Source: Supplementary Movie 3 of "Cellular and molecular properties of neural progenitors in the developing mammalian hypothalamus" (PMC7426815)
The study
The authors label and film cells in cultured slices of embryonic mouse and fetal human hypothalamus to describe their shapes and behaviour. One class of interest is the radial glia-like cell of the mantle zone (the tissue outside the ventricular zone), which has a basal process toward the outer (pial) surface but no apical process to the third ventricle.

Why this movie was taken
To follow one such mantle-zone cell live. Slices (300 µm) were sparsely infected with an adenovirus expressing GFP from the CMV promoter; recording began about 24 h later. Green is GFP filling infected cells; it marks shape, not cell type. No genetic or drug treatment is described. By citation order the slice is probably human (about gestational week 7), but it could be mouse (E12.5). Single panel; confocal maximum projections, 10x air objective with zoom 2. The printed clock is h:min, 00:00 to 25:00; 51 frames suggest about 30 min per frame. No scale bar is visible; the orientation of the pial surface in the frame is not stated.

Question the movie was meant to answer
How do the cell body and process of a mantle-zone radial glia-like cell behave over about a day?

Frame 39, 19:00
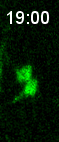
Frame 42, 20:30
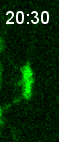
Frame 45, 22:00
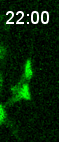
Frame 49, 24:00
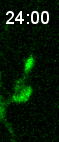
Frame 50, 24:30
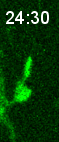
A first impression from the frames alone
The daughter pair swings from an oblique division axis back onto the mother's old fibre axis. Seen: at 18:30 the daughters lie obliquely, by eye roughly 50 degrees from the mother's fibre. At 19:00 the offset is about half that, and at 20:00 to 20:30 they lie end to end. From 22:00 to 24:30 their line tilts slightly past vertical and matches, within a few degrees by eye, the axis of the stretched mother at 05:00. Rotation is therefore progressive, in one direction, and stops near the mother's axis, although no visible fibre had been present for hours. Inference: the axis may be stored outside the visible soma, in hidden fibre remnants, adhesion tracks or oriented matrix, so the division plane would not fix the daughters' final arrangement. Known: cultured cells can realign along retraction fibres after mitosis. The earlier notes mention sliding into line but not the total swing or where it ends.

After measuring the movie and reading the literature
Newborn cell pair swings onto mother's old line
In one filmed cell from fetal human hypothalamus that divided at a slant, the two daughters swung about 60 degrees and settled roughly along the line of their mother's lost fibre, but two other slanted divisions of this cell type did not end that way, so a memory of the old line is not supported as a rule.

What went against the idea comes first. Among eight filmed mantle-zone radial glia-like divisions, three began clearly oblique to the mother, and only one, this cell, returned to her axis. In Movie 7, cell 2 had a mother lying at about -65 to -72 degrees; the pair formed at +37, turned to between +10 and -8, and so stayed about 60 degrees or more off her line. Cell 3 stayed oblique or side by side for over four hours, though its angles and its mother's axis are poorly measured. The other five began roughly in line and cannot test the idea. Ablation, membrane labelling and depth measurements cannot be run here.

The observation itself holds. The cell is human and is printed as Fig. 2d. It loses its process, stays round for about five hours, and divides about 50 degrees left of vertical, some 60 degrees from its old fibre. The pair then turns to vertical by 20:00 and settles near +12 from 22:00 to 25:00, within the mother's earlier range. One exponential with a time constant near one hour describes this. Separation and centre hardly change during the main swing, so real turning is more likely than tilt or drift. The last ten degrees or so mix turning with separation and spreading.

During rounding nothing above noise remains on the old line, although the same measure finds the earlier fibre easily. A thread on the mother's distal column is weak at best during the swing and clear only from about 21:00. Regrowth fits this. A drained remnant is not excluded, because in Movie 4 the process dims at rounding and soon brightens.

A ventricular radial glial pair in Movie 2 also comes into line, but that is another cell class. Movie 5's fibre-less pair turns without a fixed end.

The nearest opened paper reports that human forebrain neuroepithelial cells retract the process in mitosis and regrow it, often in a different position. Correction of oblique divisions is known in epidermis and respreading into the mother's footprint in culture. The source paper prints the oblique and stacked stills and plots division angles, but in the passages read does not describe the swing.

Seen: one swing ending near the mother's axis. Untested: its cause. I read it as ordinary post-mitotic spreading and regrowth, and claim no rule for this cell type.

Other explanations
1. Mother-specific stored axis (hidden fibre, adhesion track); about 15%. For: end angle within her range; later thread within about 1 px of her distal column; in Movie 4 the process dims at rounding and is soon bright again, so a drained fibre could be missed. Against: 1 of 3 oblique hmRG divisions returned; Movie 7 cell 2 ended about 60 degrees or more off; no remnant above noise during rounding.
2. Loose pair stopping near the axis by chance; about 15%. For: only 1 of 3; Movie 5's pair turns widely without a fixed end. Against: monotonic swing and a plateau of about 3 h; chance match about 11%.
3. Depth change, tissue rotation or drift; about 5%. Against: near-constant separation and steady centre. No z data.

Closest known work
PMC5290330 (opened by keyword), nearest: in early human forebrain, 40 of 40 neuroepithelial cells retract the basal process in mitosis and both daughters regrow one, with growth cones; the new process is often in a position distinct from the original. Same: loss of the process at rounding and regrowth afterwards, in human tissue. Differs: ventricular cells with 36 of 38 perpendicular cleavages; no daughter swing in the passages read. It argues against a stored track as a rule.
PMC6959978 (opened by keyword): oblique anaphase axes in mouse epidermis are corrected within 1 h. Same: division axis is not the final axis. Differs: epithelium, faster, reference is the basement membrane.
PMC7614879 (opened by keyword): cultured cells respread along retraction fibres into the mother's footprint. Same: the proposed memory. Differs: flat adherent culture.
PMC7467727 (opened by keyword): oRG fibres; no swing in the passages read.
Left as new: one measured swing of an hmRG pair of about 60 degrees, and a small count showing that it is not general.

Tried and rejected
Changed after checking: the memory reading, after Movie 7 cells 2 and 3. Otsu blob orientation merges or splits the pair, replaced by two-component fits. Remnant search: negative with positive control. Row-band thread search was ambiguous, replaced by on-track scores. Automatic peak angles in Movies 2, 5 and 8 jump between objects, so those are described mainly by eye. Movie 7 blob angles mix soma, process and neighbours; cell 3 is the least reliable (27 to 41 at frame 94, then about -35 when one daughter alone is picked), and its mother's axis is poorly defined (-27 to +12). Movies 1 and 6 were not opened.

